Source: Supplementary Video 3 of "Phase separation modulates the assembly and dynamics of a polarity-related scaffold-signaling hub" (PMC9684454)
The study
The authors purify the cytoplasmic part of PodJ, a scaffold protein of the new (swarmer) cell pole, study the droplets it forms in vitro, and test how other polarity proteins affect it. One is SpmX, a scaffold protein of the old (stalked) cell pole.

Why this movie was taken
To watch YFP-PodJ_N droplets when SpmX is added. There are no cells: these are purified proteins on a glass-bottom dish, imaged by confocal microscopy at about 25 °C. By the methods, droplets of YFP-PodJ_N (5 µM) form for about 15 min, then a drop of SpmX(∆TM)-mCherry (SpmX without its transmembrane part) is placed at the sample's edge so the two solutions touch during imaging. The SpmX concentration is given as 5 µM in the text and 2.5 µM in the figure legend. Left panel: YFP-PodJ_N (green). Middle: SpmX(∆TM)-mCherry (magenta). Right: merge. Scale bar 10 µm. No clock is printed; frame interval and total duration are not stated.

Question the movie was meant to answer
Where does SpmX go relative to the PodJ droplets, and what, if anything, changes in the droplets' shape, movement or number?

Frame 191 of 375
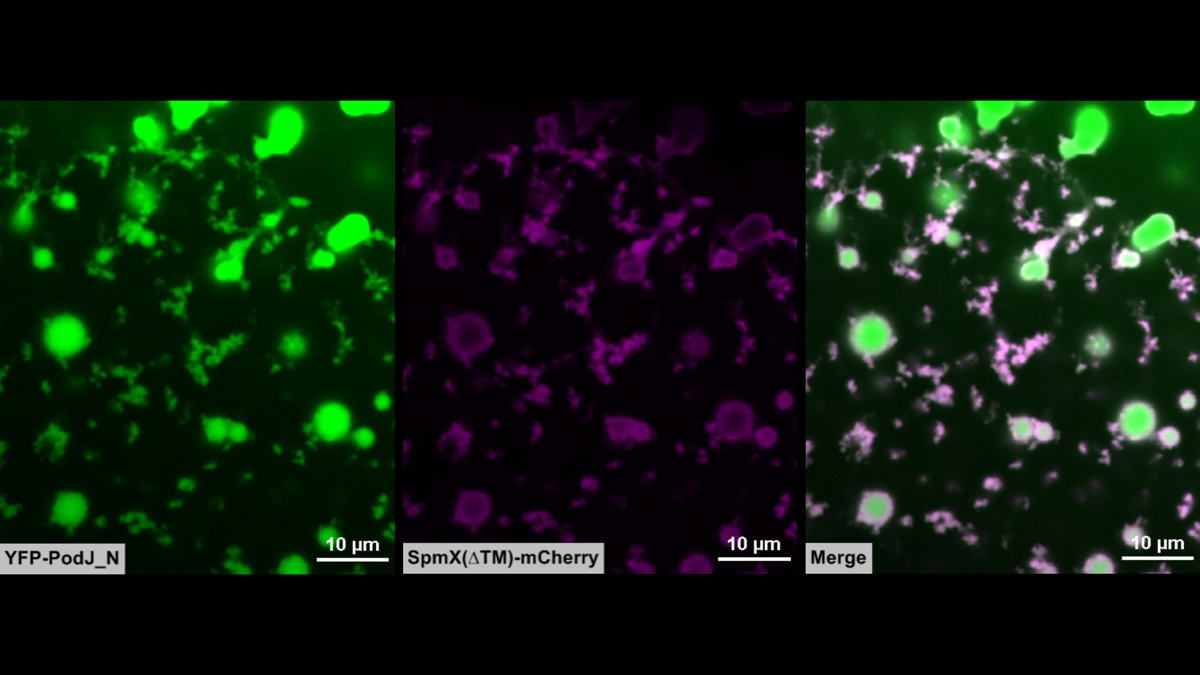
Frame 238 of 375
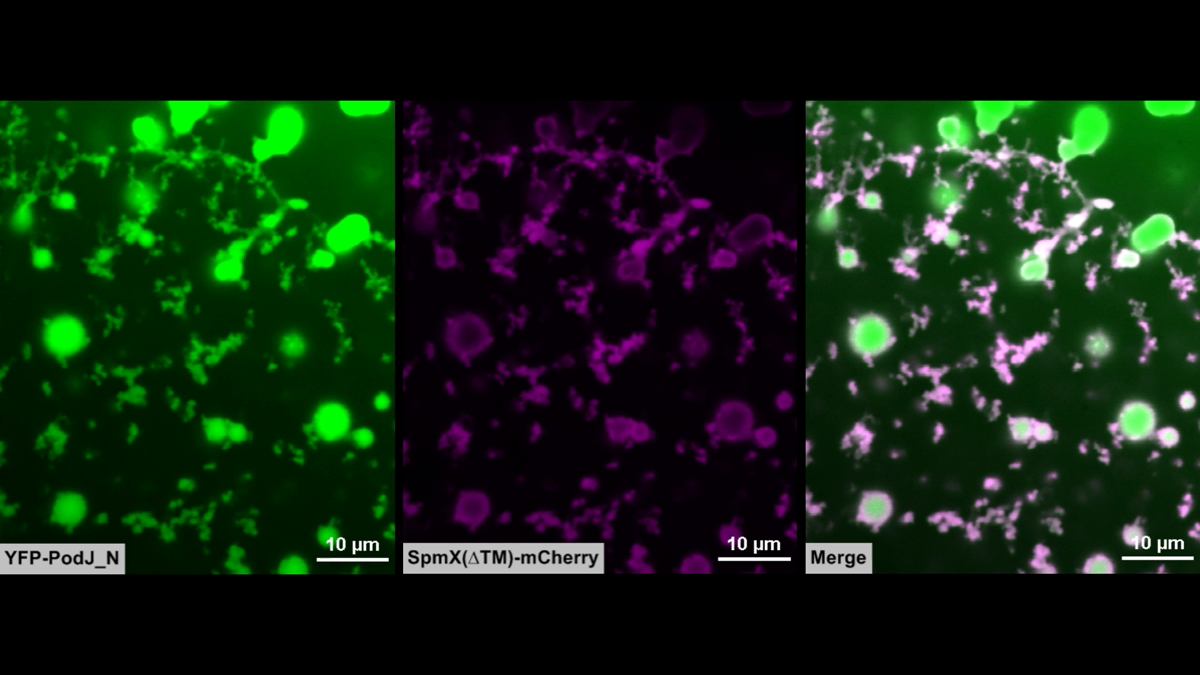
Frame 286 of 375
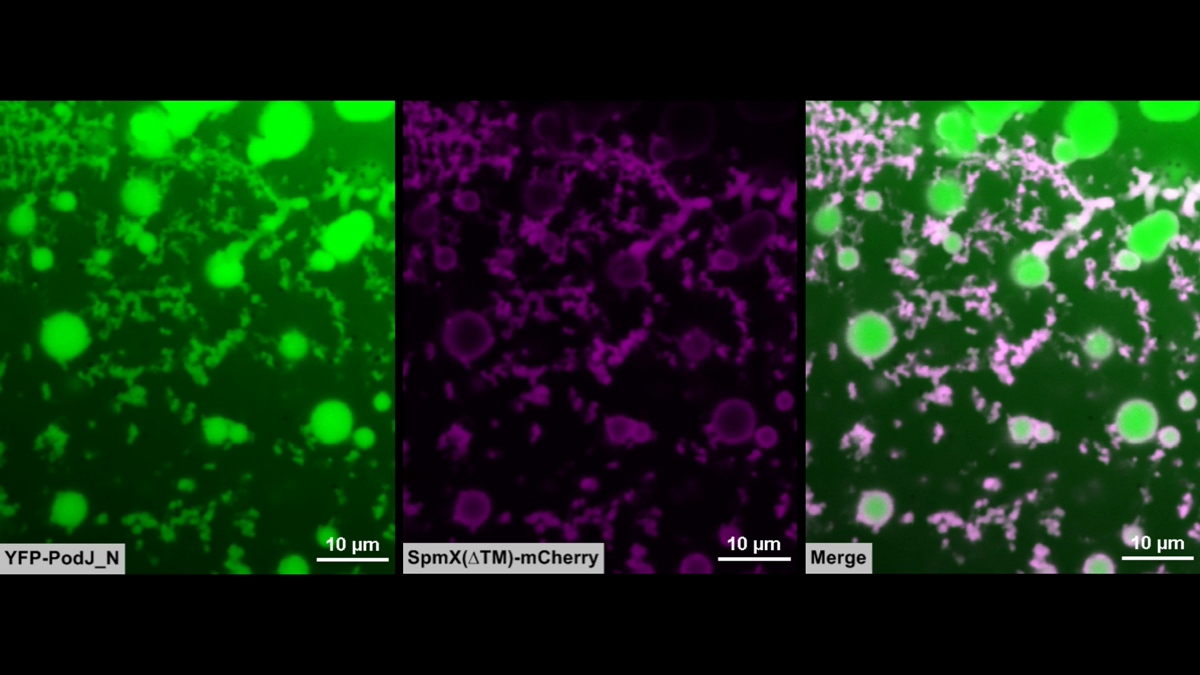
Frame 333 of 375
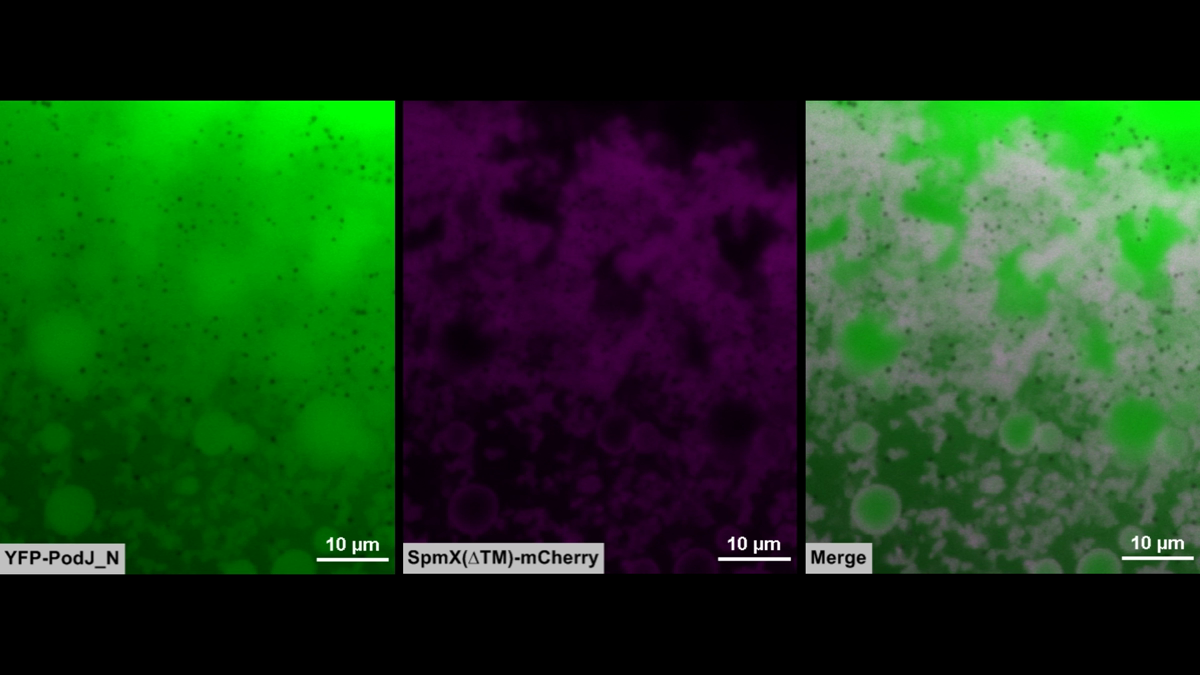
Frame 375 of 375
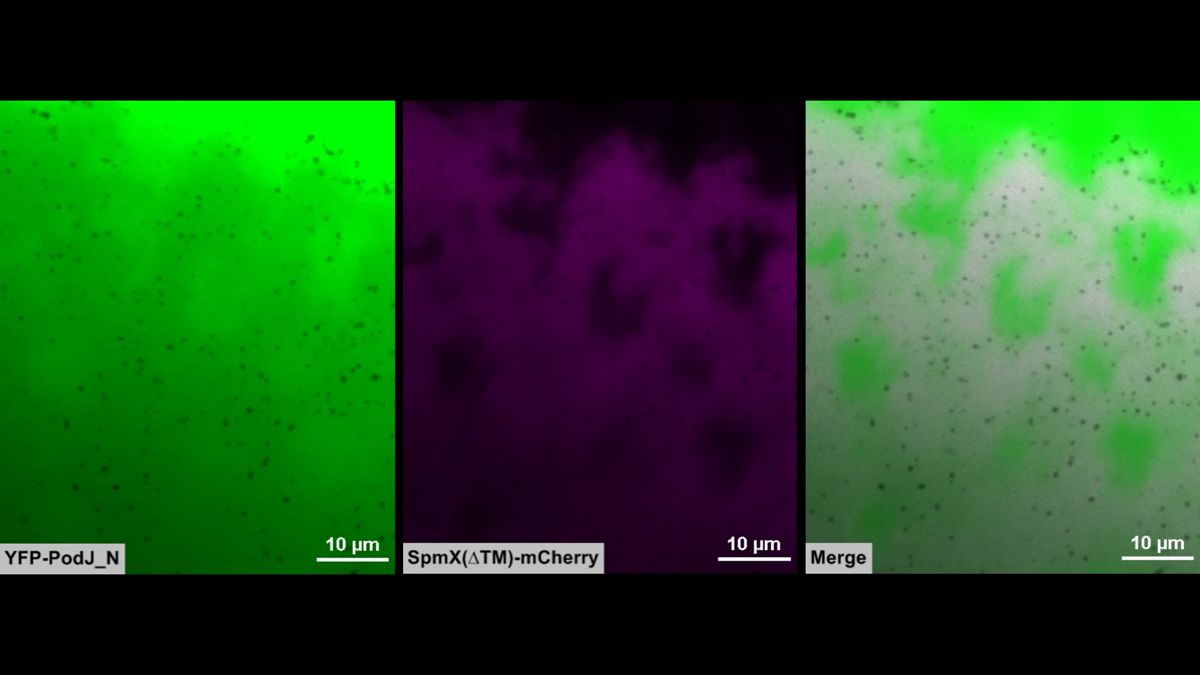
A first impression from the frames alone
Thick SpmX-PodJ_N strands appear to indent or be engulfed by large droplets, leaving notched, U-shaped PodJ_N-rich regions. Seen: at about frame 310 the strand attached to the lobed droplet ends inside the droplet outline, leaving a wedge-shaped bite. From about 321 to the end the PodJ_N-rich region there is a U opening around the strand. At the elongated pair, prongs of the thick branches project into the PodJ_N-rich region and leave a similar notch. The notes treat these gaps as droplet shadows or footprints, but do not explain the notches. Inference: a solid-like strand may push into a soft droplet, the droplet may wet around the strand, or co-assembly may grow inward from a contact and consume droplet material locally. The last option would be a local route for remodelling condensed PodJ despite the SpmX-poor interior. Overlap of a strand lying below the droplet in the optical section could look the same.

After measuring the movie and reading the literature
SpmX clump lies inside PodJ droplet outline
At two of two contacts examined, material rich in the protein SpmX lies inside the imaged outline of a PodJ droplet, but PodJ is not clearly missing there and the outlines of unrelated droplets widen at the same time, so the movie cannot show that the clump bites into, or is swallowed by, the droplet.

The decisive test, depth at a strand-droplet contact, cannot be run: the movie has no z-stack. What follows covers two contacts in one movie.

SpmX coats PodJ_N droplets and forms branched SpmX-PodJ aggregates between them. At 2 of 2 contacts, SpmX-rich material lies inside the droplet's outline. At the lobed droplet it reaches 3.3 times the annulus median at frame 310, against 1.1-1.5 in two droplets without a thick strand. At the elongated pair it is 40 against 17. At the lobed droplet its brightness matches other strands, so it is probably in the section.

PodJ does not show the same notch. At the lobed droplet green is at least as high along the strand as at other angles; at the pair there is a dip of a few per cent, mainly against one flank. The U in the merge is better called SpmX-poor than PodJ-rich.

The time course is ambiguous. The clump was attached by about frame 70-107. From frame 246 on, 3 of 3 measured droplets widen, two of them without thick strands, while interior SpmX falls and a dotted film comes into view. From 332 on, dots and SpmX gaps shift together. This suggests the section nears the glass or droplets flatten on it, which would bring a fixed clump inside the outline; that cause is inferred. The paper reports no droplet growth with SpmX.

Some measurements go against this. At the lobed droplet the outline moves outward about 1.3 um from frame 278 to 310, but the inner tip also moves inward about 1 um after drift correction. The pair's prong is steady from 305 to 332 yet about 1.3 um deeper by 375, and about 2 um of late SpmX advance at the lobed droplet is not explained by drift. A sloping strand and film blur could do this, but so could slow inward growth or wetting. Since co-assembly contains PodJ, green cannot decide.

The paper shows aggregates touching droplets and a widened section before the final film, but no notch; controls end in a similar film. The nearest opened paper has alpha-synuclein clusters coating TDP-43 droplets, not strands inside them. The other two movies contain no SpmX.

My verdict: a real SpmX notch, a largely illusory PodJ notch, and a time course most likely produced mainly by the changing section (about 60%). A true pocket remains possible. Z-stacks at one contact before and during widening would settle it.

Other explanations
Not mutually exclusive; the widening section could be what reveals (1) or (4).
(1) Static partial wetting or engulfment of a pinned clump. For: full SpmX brightness inside the outline, persistent U, kidney-shaped SpmX rim beside the clump at frames 118-161. Against: no PodJ deficit at 1 of 2 contacts, a small one at the other; no separate rim seen round the bite. About 40%.
(2) Strand actively pushing in. For: inner tip shift of about 1 um. Against: bright body roughly in place, outline moves outward by about as much. No force or shape test. About 8%.
(3) Inward growth consuming PodJ. For: tip and prong lie deeper late, items (i)-(iii) above. Against: green not reduced at the lobed droplet. Co-assembly is itself PodJ-rich and no bleaching was done, so green cannot exclude it. About 12%.
(4) Strand above or below an intact droplet. For: green disc un-notched at the lobed droplet. Against: full SpmX brightness. About 35%.
(5) Merge-colour effect: supported for the 'PodJ_N-rich' wording at both contacts, but does not explain the SpmX notch.

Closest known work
Nearest opened: PMC10697960 (passages): alpha-synuclein clusters on TDP-43 droplets, blocks fusion and later envelops them. Same: a second protein clusters at the interface. Differs: the protein coats the droplet; the passages read describe no strand lying inside the outline. PMC9684454 (source, opened): same proteins, shell and aggregates; no notch. PMC10533390 (passages): hnRNPA1 fibrils promoted at condensate interfaces; one protein, amyloid. PMC10127582 (passages): PodJ-PopZ interaction; nothing on SpmX notches in the passages returned. Abstract only: PMC8238508 (MEG-3 on PGL-3), PMC9106579 (filament adhesion to stress granules), PMC11919390 (optical aberrations affect confocal contact angles).
Left as new: only the SpmX-filled notch at 2 contacts in one movie, with its 3D shape unknown.

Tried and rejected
First drift estimate from dots locked on black padding; redone inside the image and cross-checked by correlation. Nearest-neighbour dot drift summed over all frames gives 26.5 px by frame 373; direct registration of 332 to 375 gives 14-15 px, consistent with it (16 px). Gap solidity segmentation merged neighbouring gaps and gave no usable notch statistic. Radial-profile radii wandered late; circle fits replaced them, but fail for the lobed droplet after about frame 316. Only 151 of 375 frames are unique. Green is near saturation in droplets until about 289, so green comparisons use 300 onward. Pure out-of-focus blur was rejected as the sole cause because SpmX brightness matches other strands. Not done: z-stack, bleaching, template tracking of the clump, outline fit at the pair. My earlier wording that the clump 'stays almost still' was too strong and is narrowed here.

